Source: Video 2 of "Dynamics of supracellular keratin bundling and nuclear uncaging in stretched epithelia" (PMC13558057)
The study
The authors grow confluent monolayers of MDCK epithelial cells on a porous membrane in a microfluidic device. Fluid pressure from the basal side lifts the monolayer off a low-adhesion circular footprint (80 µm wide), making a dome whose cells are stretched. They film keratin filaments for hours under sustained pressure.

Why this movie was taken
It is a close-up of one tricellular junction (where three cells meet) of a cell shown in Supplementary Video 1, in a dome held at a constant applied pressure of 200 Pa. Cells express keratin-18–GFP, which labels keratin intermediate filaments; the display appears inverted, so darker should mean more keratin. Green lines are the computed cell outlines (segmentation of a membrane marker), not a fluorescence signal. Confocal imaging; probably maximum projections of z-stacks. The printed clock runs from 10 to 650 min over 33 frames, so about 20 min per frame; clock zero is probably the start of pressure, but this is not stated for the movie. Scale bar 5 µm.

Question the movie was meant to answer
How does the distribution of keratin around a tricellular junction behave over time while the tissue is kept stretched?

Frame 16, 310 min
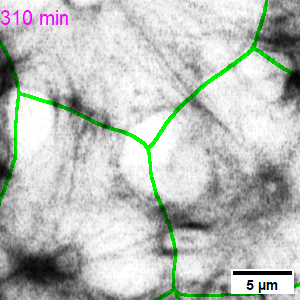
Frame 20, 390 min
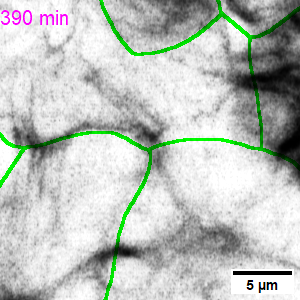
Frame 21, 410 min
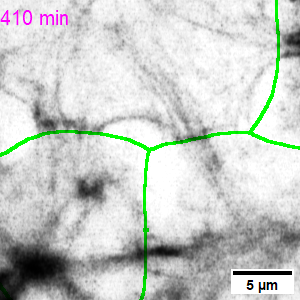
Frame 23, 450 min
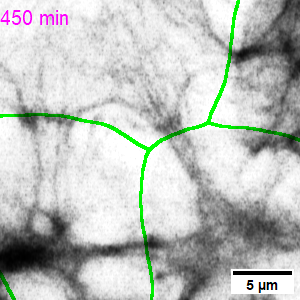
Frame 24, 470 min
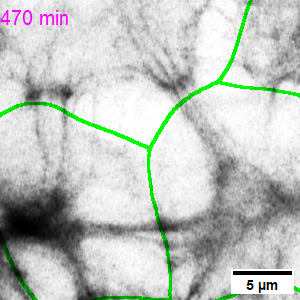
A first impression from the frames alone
Keratin edges in three cells line up into one smooth, rounded multicellular rim with arch-shaped cables. Seen: at 350 min the space is nearly circular, about 9 µm across, and its thin keratin edge passes across cell borders. From 410 min an arch in the upper cell spans two anchorages, and at 490-510 min a smoothly curved cable bounds the space in the right-hand cell. Three independently retracting networks need not share one smooth contour. Inference: the rim may be a ring under line tension pinned at desmosomes, as with actin arcs between adhesions, or filaments pushed aside by a pressurised gap or fluid pocket. The curvature could distinguish these and serve as a force gauge.

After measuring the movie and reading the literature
Rounded keratin-free patch where three cells meet
At one meeting point of three stretched cells, the retreating keratin networks leave a patch that looks nearly round at moments and later has arch-shaped edges ending at keratin-rich spots on the borders, but nothing measured shows that a tense multicellular ring shapes it.

The tests that would settle the proposed mechanism cannot be run here: no arch was cut, no height data are available, and neither actin nor desmosomes are shown. Two tests that could be run came out against it. Arch radius does not follow the distance between anchor points (r=-0.13, 8 frames), and in the frames where the rim looks round the keratin edges do not line up robustly across the cell borders. Everything below concerns one vertex in one dome.

What is seen: keratin withdraws from the point where three stretched cells meet. At 350 min the pale area is compact, about 53 µm², and fits a circle of 4.2 µm radius to 12%. Four of twelve measured frames fit that well: 290, 330, 350 and 530 min. Roundness therefore comes and goes, and the sequence is not a clean ring stage followed by arcs. Nor is roundness special to a three-cell rim: 12 of 107 voids lying within one or two cells are as round as the best three-cell ones.

The arches are real. In all eight frames from 410 to 550 min a line of keratin in the upper cell, brighter than both sides, spans 7-9 µm with the mesh outside and the void inside. They are only roughly circular: two ways of estimating radius disagree.

From 410 min the edge on one side of a border lies closer to its partner (median 0.39-0.71 µm) than to edges on other borders (1.10-1.85 µm), in all six analysis settings. At 310-370 min this separation appears only when sampling close to the border, where blur helps, and vanishes farther away. At 350 min the outline has no detectable kink at its crossings, while the same test finds a cusp at 490 min.

The simplest reading is the reported depleted zone, bounded late by the free edges of three networks attached near the same border sites. The paper reports mirrored bundles and models desmosomal attachment. That tension or shared desmosomes shape the edge is inference. Chance joining in projection, or a thinned bulging area, remain possible; a through-hole is unlikely, since the authors report continuous actin and junctions.

There is no independent repeat: both other experimental movies show the same cells. The paper reports the zones and their area, not rim shape in what I read; Supplementary Fig. 1 is a schematic without arches, and the main figures were not available. The nearest known shapes are actin arcs and actin-ringed tunnels. What is left as new is a geometric detail at one vertex.

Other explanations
1. Edges that only look joined, by chance or projection, in the round stage: about 20%. For: no robust cross-border match at 310-370 min; equally round voids occur within one or two cells; the right-hand part of the void keeps signal in frames 16-18 (median 19, 8, 7 against 0-7 elsewhere). Against: crossings in frame 18 show no detectable kink.

2. Filaments displaced by a pressurised pocket or a thinned, bulging area: about 12%. For: rounded voids; the paper says zones look like gaps. Against: the authors report continuous actin cortex and junctions, which excludes a through-hole but not a thinned area. Untested.

3. A supracellular keratin ring under line tension: about 5%. For: smooth crossings in frame 18, low circle residual in frame 27. Against: arcs differ in radius, a cusp in frame 25, no radius-span relation (weak test), no robust match in the round stage.

4. Display or segmentation artefact: about 3% for the void; frame 20 does have a misplaced vertex.

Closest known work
Nearest: PMC13558057 (source, opened): same depleted zones, mirrored bundles and desmosome-attached model. Left as new: only the arch-shaped edges and the late cross-border match, at one vertex.

PMC8391736 (opened): circular actin arcs between adhesions, R = line tension/surface tension, R rising with span. Differs: actomyosin at single-cell free edges; no such relation seen here (n=8).

PMC5490010 (opened): round transcellular tunnels with an actomyosin cable. Differs: a true hole in one cell, actin.

PMC2390850 (opened): keratin bundles straighten on stretch; no voids in passages read.

PMC7010626 (opened): keratin firmly anchored at desmosomes; no arches in passages read.

PMC8932528 (abstract only): plectin needed for keratin rim, spokes and desmosome patterning.

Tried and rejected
My first draft called the round stage brief and said edges begin unmatched and become matched as the rim forms. Both were narrowed: frame 27 is as circular as frame 18, and the match in frames 16-19 disappears when sampled farther from the border.

Plain threshold segmentation leaked into pale cells, so polar rim fits were used. Radius against span gave no relation. Roundness as a sign of a multicellular ring was rejected because one- and two-cell voids are sometimes as round. Frame 20 set aside.

